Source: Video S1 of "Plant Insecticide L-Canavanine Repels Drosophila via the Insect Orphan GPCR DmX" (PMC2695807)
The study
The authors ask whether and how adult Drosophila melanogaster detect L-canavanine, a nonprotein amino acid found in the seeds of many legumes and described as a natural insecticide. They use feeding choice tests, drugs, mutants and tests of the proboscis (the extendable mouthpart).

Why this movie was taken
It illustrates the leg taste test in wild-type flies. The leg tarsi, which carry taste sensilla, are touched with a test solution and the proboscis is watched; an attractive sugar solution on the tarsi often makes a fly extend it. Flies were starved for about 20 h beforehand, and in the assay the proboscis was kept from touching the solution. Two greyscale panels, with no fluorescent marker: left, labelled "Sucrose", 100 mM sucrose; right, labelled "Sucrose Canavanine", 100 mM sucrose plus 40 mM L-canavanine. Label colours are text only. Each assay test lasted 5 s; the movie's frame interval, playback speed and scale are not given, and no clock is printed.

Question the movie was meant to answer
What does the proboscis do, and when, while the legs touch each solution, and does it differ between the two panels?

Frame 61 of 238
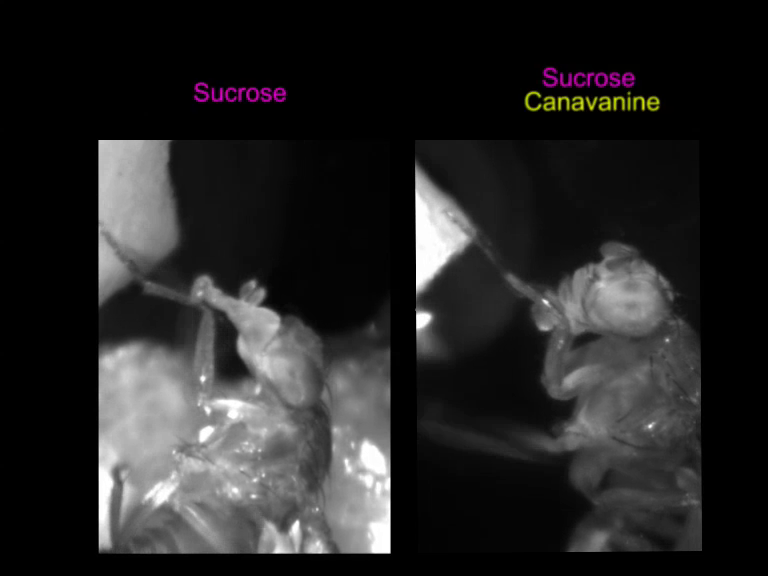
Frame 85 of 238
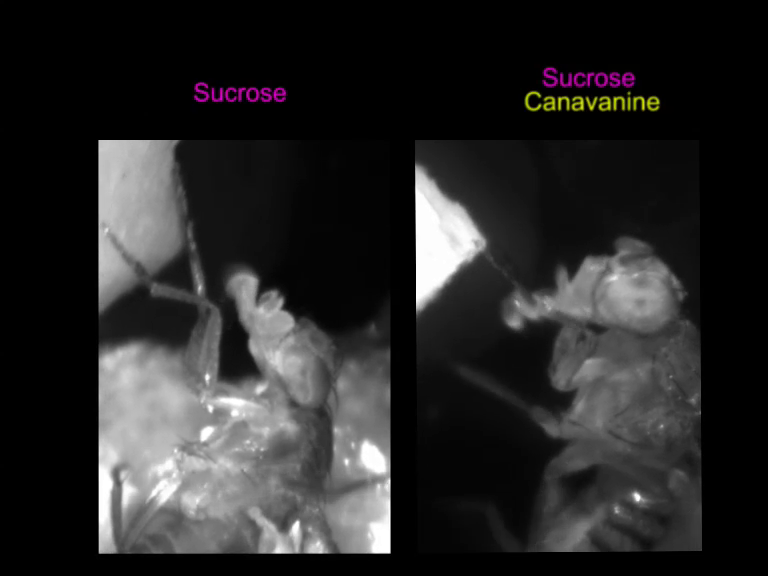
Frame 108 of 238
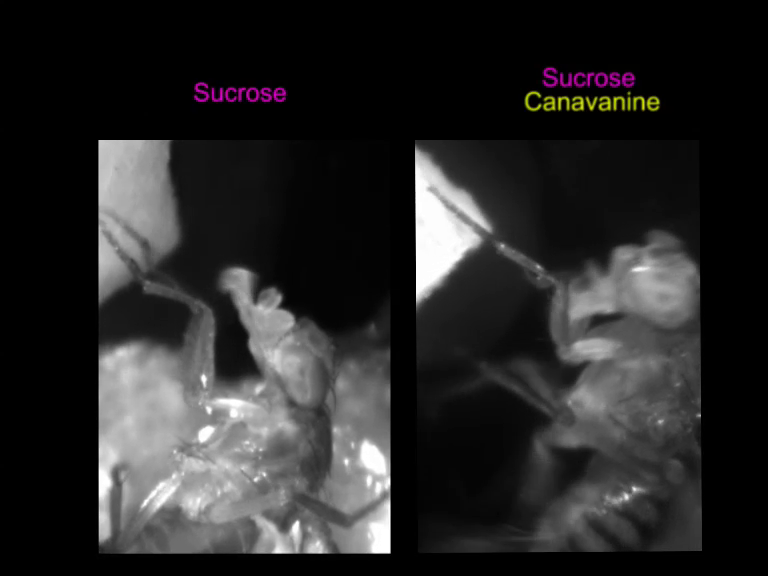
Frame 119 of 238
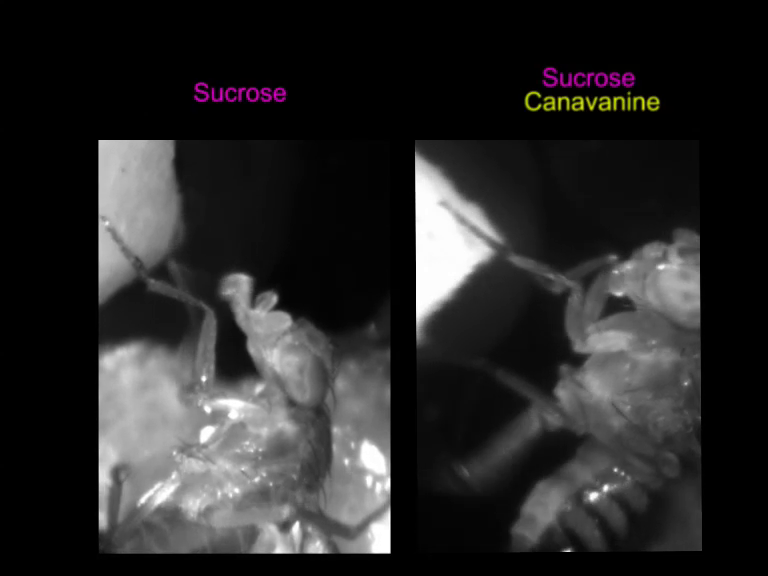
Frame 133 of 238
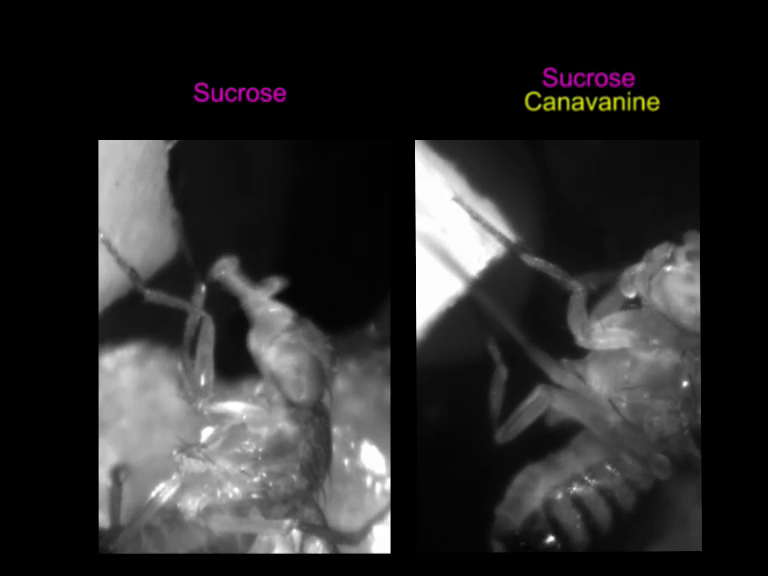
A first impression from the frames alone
A quickening reach and withdrawal rhythm under steady leg sugar contact. Frames: seven withdrawals are centred near 46, 82, 114, 143, 167, 192 and 217. The intervals are about 36, 32, 29, 24, 25 and 25 frames, an orderly shortening that then levels off, while one tarsus stays on the sugar. Simple sensory adaptation would be expected to slow or weaken the output. Inference: a central feeding rhythm may speed up when the expected labellar food does not arrive, or the fly may be searching.

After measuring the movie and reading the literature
Sugar-touched fly's repeated mouthpart reaches come faster
In one hungry fly whose foot stayed on sugar it could not drink, the mouthpart reached out and partly drew back seven times, and the later cycles were about a third shorter and the withdrawals shallower than the early ones.

Tests that could not be run come first: only one sucrose fly was filmed, with no drinking control and no frame rate. Nothing here can establish a cause or say that other flies do this.

What is seen: the fly does not simply hold its proboscis out. It reaches, draws partly back and reaches again, with one tarsus overlapping the wick throughout. Tracking finds all seven withdrawals the first reader listed, within a frame, at 47, 82, 115, 143, 167, 192 and 217, with intervals of 35, 33, 28, 24, 25 and 25 frames. Onset-to-onset intervals are 39, 33, 36, then 24, 24, 25, 26. The cycle is about a third shorter in the later part and then level.

An earlier version of this report said that reach duration was constant and only the pause shrank. A check with thresholds scaled to each cycle refuted it: extended time falls from 23 to 16 frames and withdrawn time from 11-17 to 7-10. The first result came from a fixed threshold applied to withdrawals that become shallower. The first reader's quickening stands.

Whether it is gradual or a step near frame 120 is open. With six trough intervals the trend is borderline (p=0.05); the onset trend is not significant (p=0.15); the early-late split is complete, but the break was chosen after looking.

The last four withdrawals are also shallower and at a different tip angle. By eye, the rostrum stays out while the haustellum swings. Shorter travel may explain part of the shortening, but the seventh withdrawal is nearly as deep as the first and the cycle stays short.

Contact was not strictly steady: the wick drifts and the second foreleg comes and goes until about frame 160. Late cycles continue with both legs planted, so leg movement is not needed for them, yet it might have triggered the change. Video S2 has no sucrose-only fly.

The source paper says flies sustain extension to search for food and plots percentages only. The base behaviour is known: McKellar and colleagues describe repeated extensions in search of 100 mM sucrose held on the legs out of mouth reach; Schwarz and colleagues saw repetitive extensions on sweet-neuron activation. What remains is the within-bout shortening, in one fly, not found in the passages or abstracts read.

Verdict: a real observation of a known search behaviour, with a modest timing detail. Whether a central rhythm speeds up because food is missing cannot be told.

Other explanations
1. Changed stimulus as the cause of shortening (about 30%). For: wick edge travels about 35 px, second foreleg comes up around frames 119-125 near the change, weak in-phase relation of wick and tip (r -0.21 to -0.35 at lag 0, and +0.49 at lag -12 to -14 frames). Against: |r| at lag 0 is matched by 21% of circular shifts; cycles of 24-26 frames continue while the second leg is planted after about 160. That shows leg movement is not needed for late cycles; it does not exclude a trigger.
2. Central rhythm speeding up because mouth contact is missing, the first reader's idea (about 15%). For: both phases shorten, which raises it over my first version. Against: levels off at once; no drinking control or timed stimulus; cannot be tested here.
3. Sensitisation or more sensilla recruited (about 20%). Compatible; not measurable here.
4. Adaptation with weakening output: reach extent does not fall (135-143 px throughout), but shorter extended time is partly what adaptation could give, so it is not excluded (about 10%).
5. File artefact such as accelerated playback (below 5%). Both phases shortening would fit a playback change, but the change in depth and posture would not, and no splice was seen.
Percentages for 1-4 and for partial retraction overlap, as the causes can combine.

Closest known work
Nearest: PMC7316511 (McKellar 2020, passages opened). Same: 100 mM sucrose on legs, mouth contact prevented, repeated search reaches through a range of angles, haustellum angle adjustable to target. Left as new: the shortening of cycles and the change in depth within one bout, in one fly; no such trend in the passages read. 
PMC5315463 (Schwarz 2017, passages opened): repetitive complete extensions with sweet-neuron activation; CPG suggested, citing Itskov 2014 (not opened). No trend over time in passages read. 
PMC3384023 (passages opened): habituation of PER across separate brief sucrose trials, not continuous contact. 
PMC5715132 (passages opened): PER bradykinesia and tremor; no repeated-cycle trend in passages read. 
PMC9292995 (opened): no match for rhythm or repeated. 
PMC9882754 (abstract only): mechanosensory feedback during probing.

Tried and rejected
My own 'constant reach duration' reading: rejected by cycle-scaled thresholds; it was a fixed-threshold effect. First tip measure, contaminated by the foreleg: discarded. Automatic palp/rostrum tracking jumped between structures and was not used, so the rostrum posture is by eye only. Labellum area showed no clear step. Wick and second leg as pacemakers: not shown, not excluded as a trigger. Tip angle is unreliable in frames 1-12 and near foreleg overlap. Literature searches for shortening intervals found nothing relevant, weak evidence because they match titles and abstracts.

